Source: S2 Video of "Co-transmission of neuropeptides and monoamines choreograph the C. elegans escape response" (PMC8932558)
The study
The authors ask how a neuropeptide, FLP-18, and the monoamine tyramine, both made by the RIM neurons, influence movement and the escape response of the nematode C. elegans. They use mutants, overexpression strains, behavioural tracking and fluorescent reporters.

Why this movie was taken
It records locomotion of worms that overexpress FLP-18 from the cex-1 promoter, which drives expression mainly in the RIM, AVA and AVD neurons. According to the text, this transgene was in a flp-18 mutant background. A companion video shows overexpression from the gene's own promoter. The view is a single panel in greyscale transmitted light, with two dark worms on a pale surface in the frames supplied; no fluorescence is shown. The paper's behavioural assays used young adults on agar plates with a thin bacterial lawn. The caption mentions no stimulus. Frame interval, playback speed and scale are not given; many of the file's 650 frames are repeats.

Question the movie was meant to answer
How do worms with extra FLP-18 from this restricted set of neurons move and hold their bodies?

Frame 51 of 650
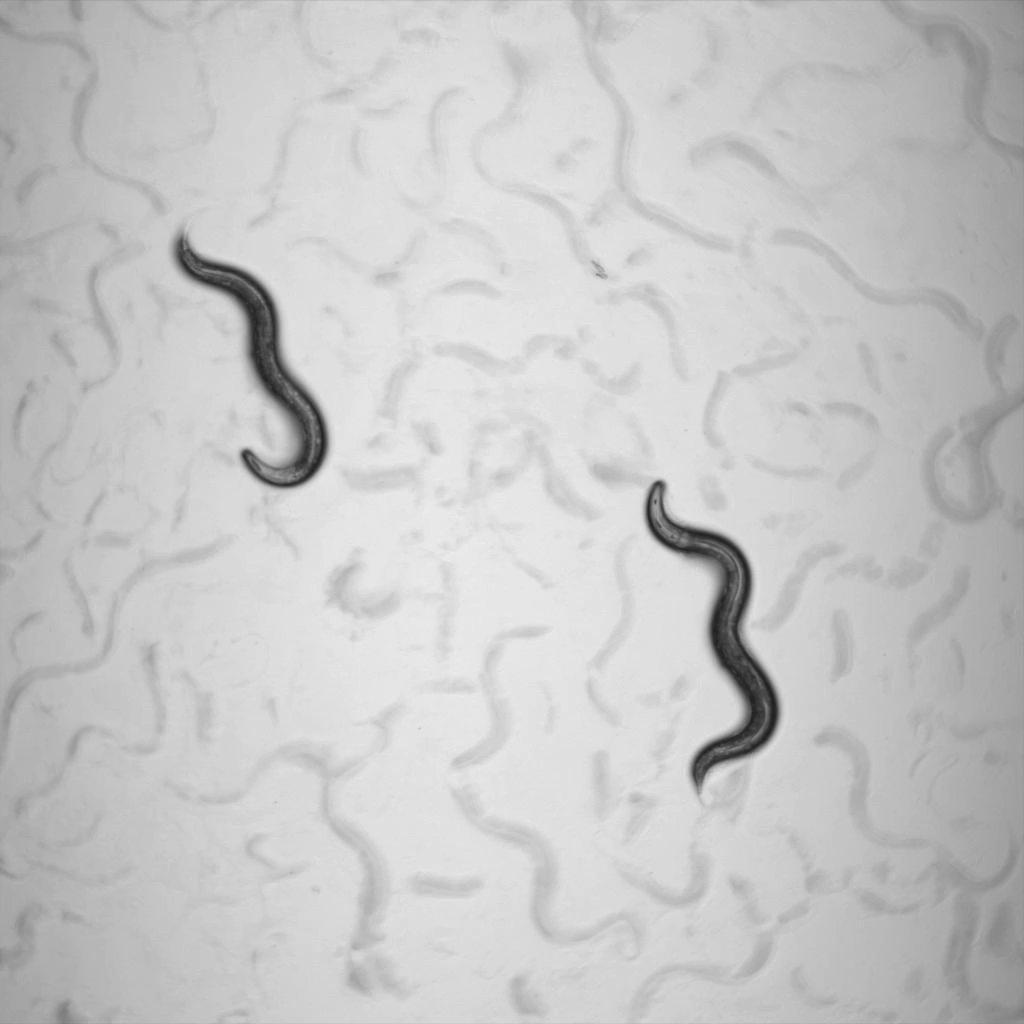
These are two *C. elegans*, probably young adults, each moving by one neuromuscular wave. Excitatory cholinergic motor neurons contract the dorsal or ventral body-wall muscle while GABA neurons relax the opposite side, so bends alternate along the body and, as they travel, push the worm against the surface. Command interneurons set direction: AVA and AVD drive reversal, while AVB and PVC drive forward crawling. RIM, wired to AVA, releases tyramine, which in other work suppresses head movements during a reversal and helps shape the escape. Here cex-1-driven neurons also make excess FLP-18, a peptide acting on G-protein-coupled receptors, so it could change bend depth, speed or reversals over seconds to minutes rather than at single synapses.

The muscles of both worms hold bends of alternating sign, so dorsal-ventral alternation persists and neither worm is flaccid or rigidly straight. The right worm carries about one and a half waves from its blunt head, at the upper end, to its tapered tail. The left worm, whose head appears to be at the lower end, has curled its anterior into a deep hook, while its rear is only gently curved. That hook could be a steering bend, the start of a turn, or exaggerated muscle contraction; a single frame cannot show travel direction or separate these.

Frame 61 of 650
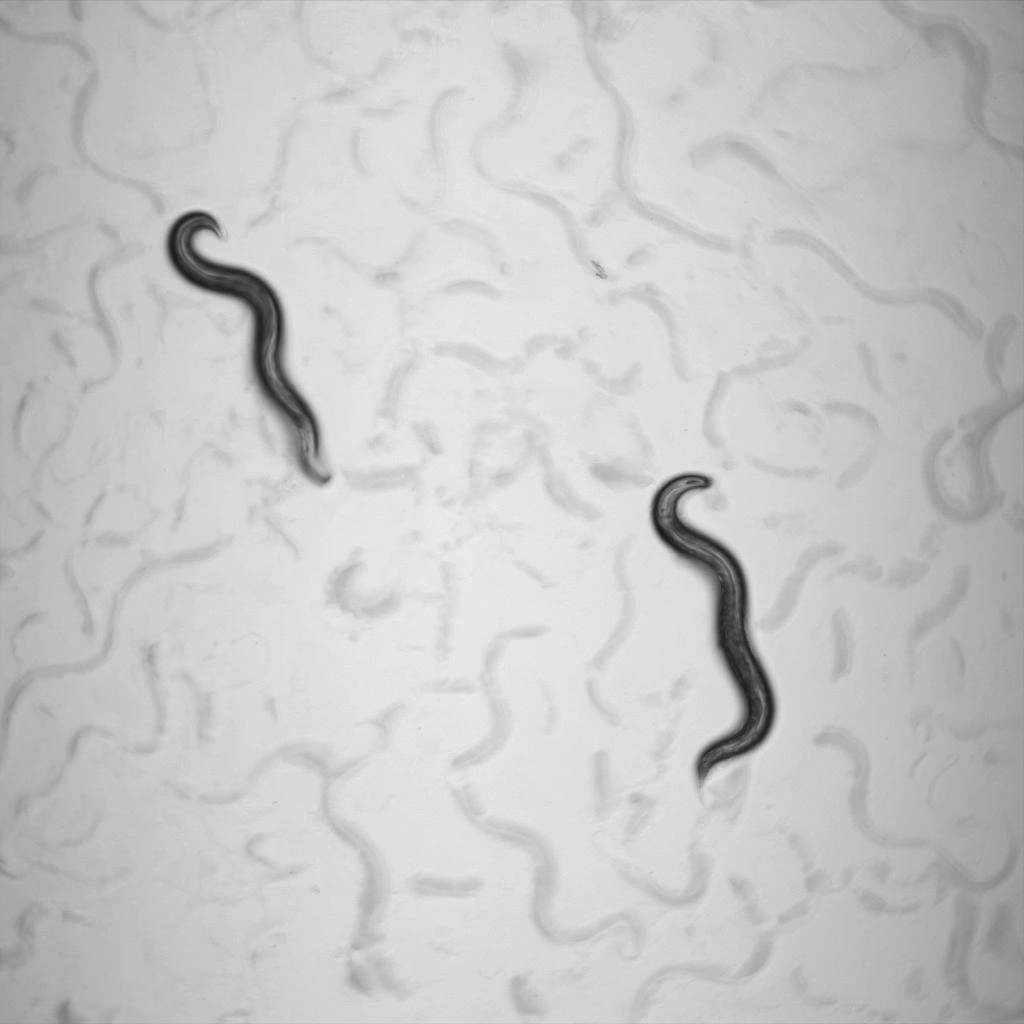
The left worm is backing up: its body slides tail-first by roughly 15% of its length, the tail curls into a tight new bend, and the head is pulled back out of its earlier hook. In other work, reversal reflects AVA driving A-type motor neurons, so that bends start at the tail and run headward; that is the likely circuit state here. The hook opened within this interval, which argues against a fixed muscle contraction. The head tip ends about 6% of a body length off the track and points slightly to the opposite side, so it is not just retracing its path, but this brief sequence cannot show whether tyramine-dependent head suppression is altered.

The right worm hardly travels. Its head and neck muscles bend progressively toward one side while the midbody straightens a little and the tail creeps slightly forward, which fits a steering bend or slow forward advance. The two worms are therefore in different motor states. No stimulus is evident, and one reversal cannot be attributed to excess FLP-18.

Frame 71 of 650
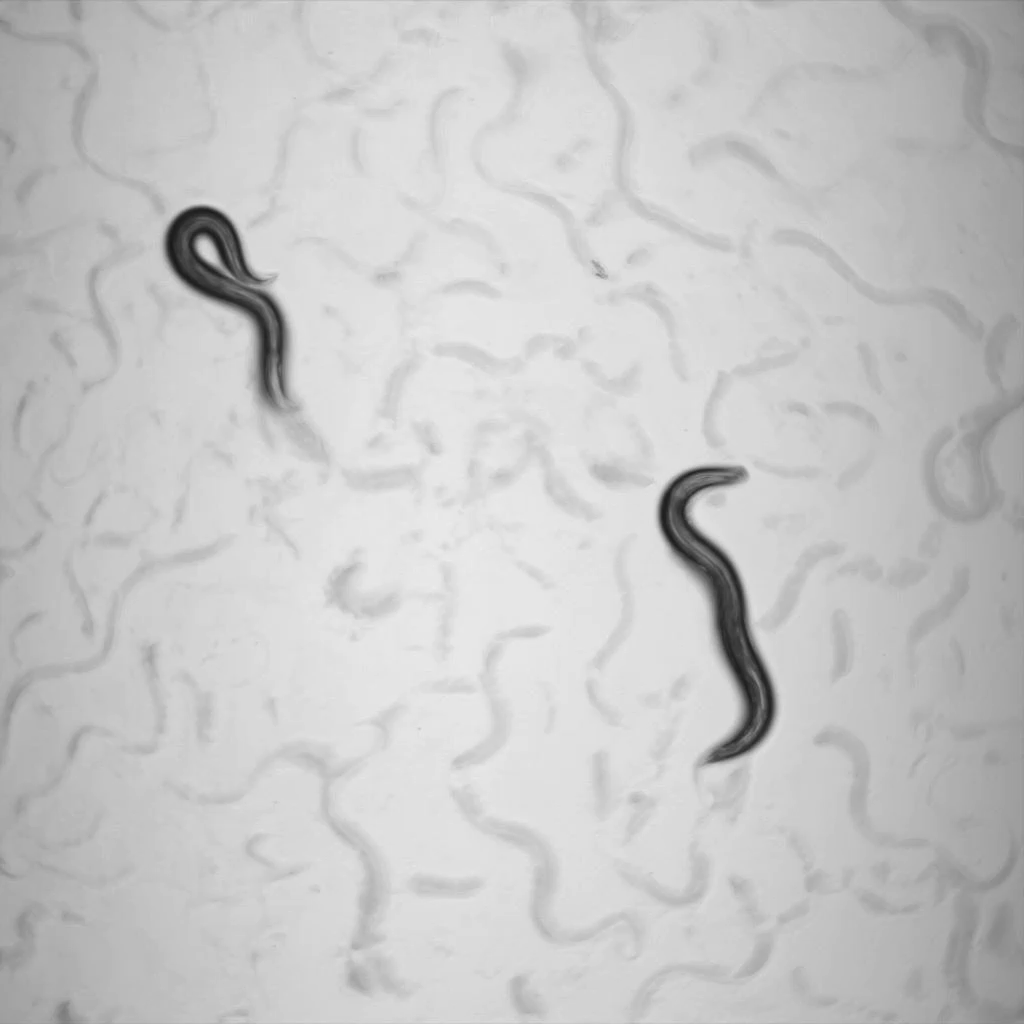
The left worm is still reversing, so this is a sustained backward run. Its head withdraws by about another fifth of a body length, leaving an imprint on the lawn, while the whip-like tail threads around a bend that stays nearly fixed on the surface. Relative to the body, that bend is therefore moving headward, as expected if AVA-driven A-type motor neurons are still active. The tail folds back alongside the midbody and its tip then flexes the opposite way, so posterior muscles can still alternate. Such deep posterior flexion could reflect peptide-altered muscle drive or simply a steep reversal bend; there is no control here. The head tip straightens early and follows without obvious side-to-side sweeps, consistent with tyramine-dependent head suppression but not a test of it.

The right worm is now crawling forward, probably under AVB and B-type motor neuron drive, though slowly: its head extends as its midbody and tail advance along their own path by only about 5% of a body length.

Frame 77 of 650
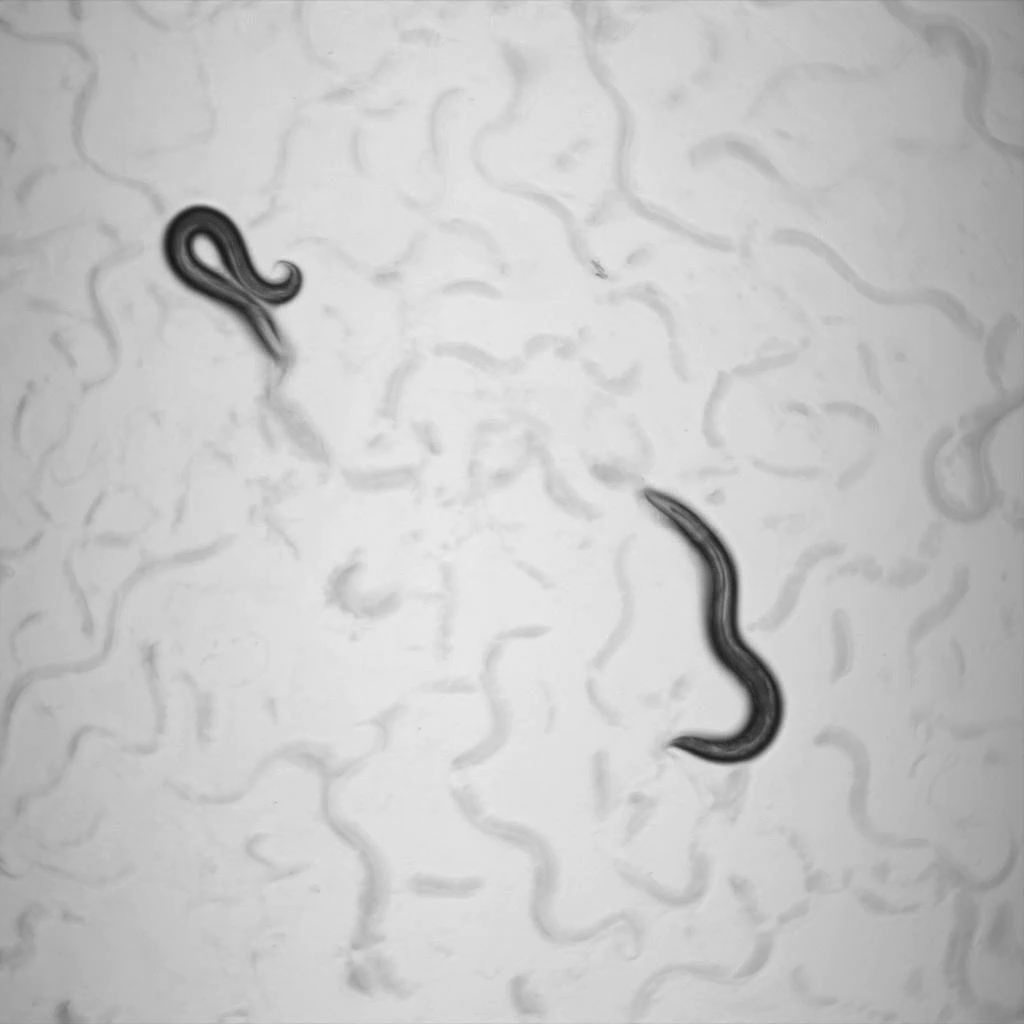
The right worm has switched from forward crawling to reversal, so its motor circuit has probably moved from AVB/B-type drive to AVA/A-type drive. The whole body slides back by about an eighth of its length as the tail pushes backward and the posterior bend deepens. The head first withdraws along its hooked path, then the hook opens quickly to the opposite side, so its tip shifts by nearly a quarter of a body length and ends about 7% of a body length outside its old track, with a shallow curve. Head suppression is therefore either not complete at the start of this reversal or not needed to explain this small flexion.

The left worm keeps reversing. Its large bend stays fixed on the surface as the head slips back by about an eighth of a body length, and the tail tightens steadily into a hook of opposite sign. Alternation thus persists, with very deep posterior bends. Both worms now reverse without a visible stimulus. Excess FLP-18 from AVA or RIM could bias this, but two spontaneous reversals without a control cannot show it.

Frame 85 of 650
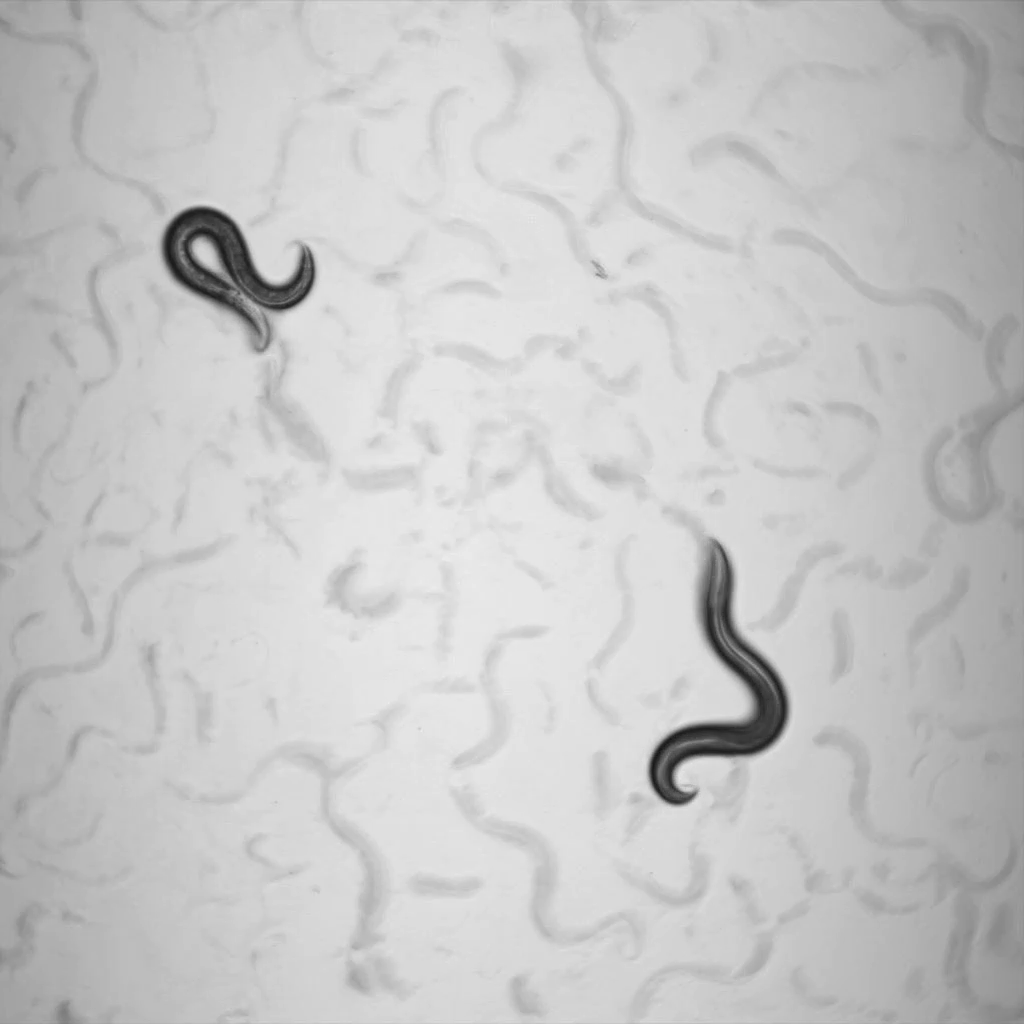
The right worm is now in a sustained reversal, probably held by continued AVA drive onto A-type motor neurons. Its head withdraws at a fairly even pace, by about a fifth of its length, and stays on its own track without sweeping, so the earlier off-track flexion has not continued. The midbody bend stays nearly fixed on the surface while the tail pushes past it and curls into a tight hook of opposite sign. A new bend is thus being made at the tail, where a backward wave starts.

The left worm's reversal slows: its head slips back only slightly, mostly early, then nearly stops. Its tail hook opens into a broader curve, so the posterior muscles can release a deep contraction. Its head tip bends off the imprinted path, perhaps because head suppression is ending or a turn is starting; drag or contact with its folded body could also contribute. Deep tail flexion now appears in both worms, but whether excess FLP-18 deepens it needs a control.

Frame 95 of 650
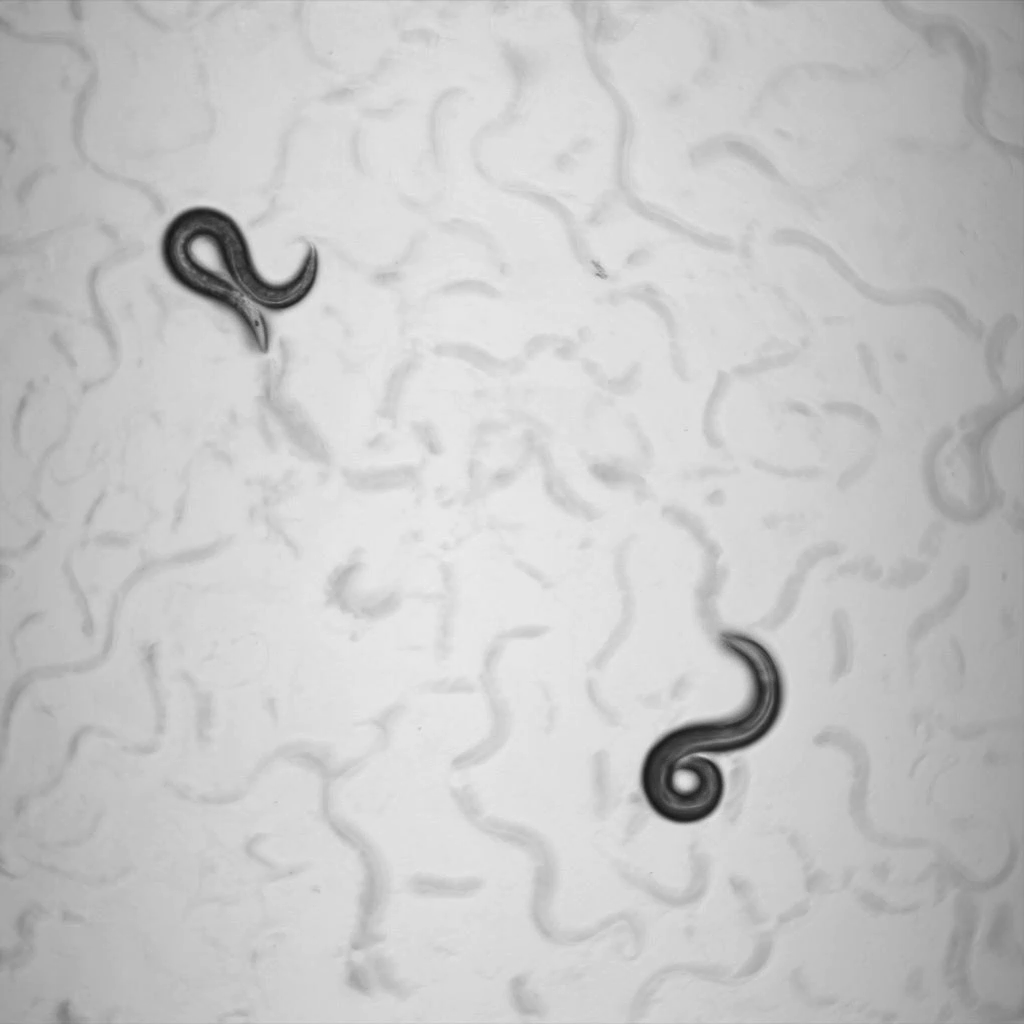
The right worm is still reversing, and its head withdraws by about another quarter of a body length, mostly early, then slows. The tail's bend has deepened into a closed coil that meets the body. Earlier the left worm's tail flexed the opposite way after its deep bend; this tail keeps curling to one side. The posterior muscles on that side probably stay contracted as A-type motor neurons continue backward drive. Excess FLP-18 might delay the alternation, but an ordinary deep reversal bend or the worm's own body deflecting the tail could produce the same coil. The head re-enters the bend its neck has just left, without wide sweeps, so head suppression may persist.

The left worm has essentially paused, holding its folded posture while its head tip makes only small flexions and its tail hook relaxes slightly. Backward drive has probably waned without forward drive taking over. This fold could be an actively held contraction or simply the posture left when the wave stopped.

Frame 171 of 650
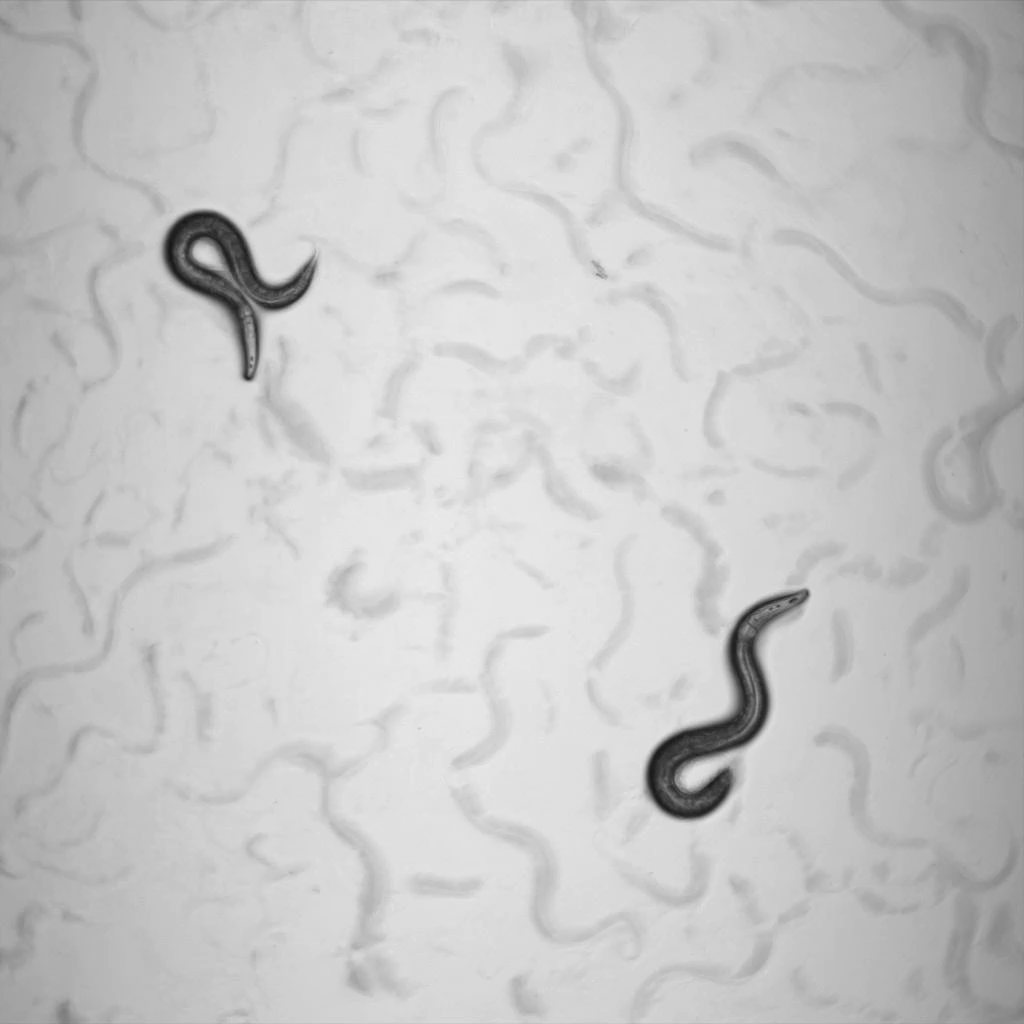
The right worm ends its reversal and switches to forward crawling, so its circuit has probably moved from AVA/A-type back to AVB/B-type drive. The head first withdraws a little further, then extends by roughly a quarter of a body length, leaving its old hooked track and bending to the opposite side. This reversal therefore redirects the worm through a modest head bend; its head never curls toward the tail as in an omega turn. The tail coil stays closed at first, then opens as the tail threads out while the bend ahead remains nearly fixed on the surface. That argues against a locked muscle contraction, although excess FLP-18 could still affect bend depth.

The left worm keeps its folded body nearly stationary, but its head flexes sideways, straightens and extends slightly. Head motor neurons are thus active while the body wave is nearly halted, so head suppression has probably lifted. The slight slide of the tail suggests at most a slow forward creep.

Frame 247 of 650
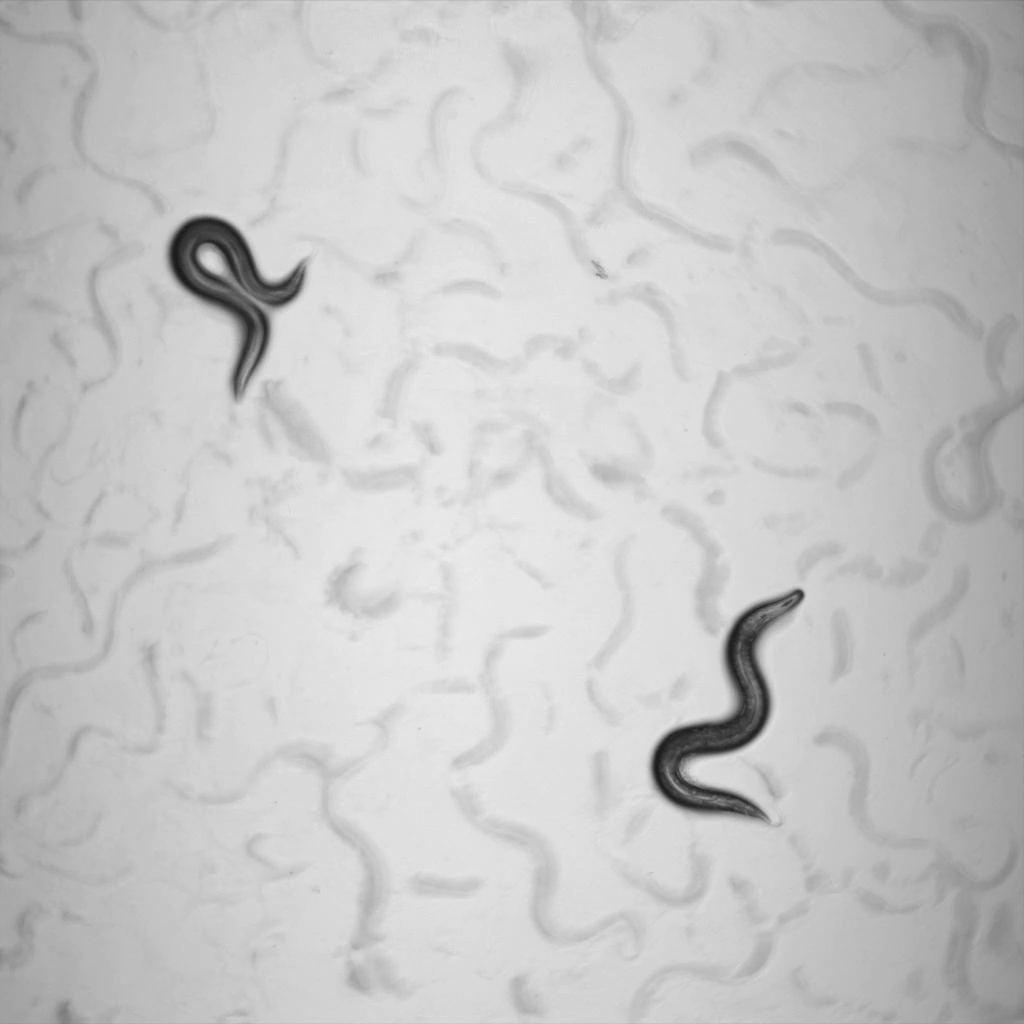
Both worms now move mainly their heads, while the travelling body wave stays weak. Head and neck motor neurons are therefore active without strong body propulsion, and head suppression has probably lifted.

The right worm's forward run does not continue. Its midbody bends stay almost fixed on the surface while its head hooks deeply to one side, then swings back and straightens, for almost no net advance. Its tail coil opens, briefly flexes the opposite way, then straightens. The posterior muscles can thus release a deep contraction and alternate, and since the midbody hardly slides, this looks more like local relaxation and bending than the tail threading forward.

The left worm sweeps its head to one side and then the other. Its neck extends slightly as its tail slides in, so weak forward drive is probably starting, although the fold persists.

Excess FLP-18 might sustain deep postures or pauses by altering circuit or muscle excitability, but ordinary pausing on food could look the same.

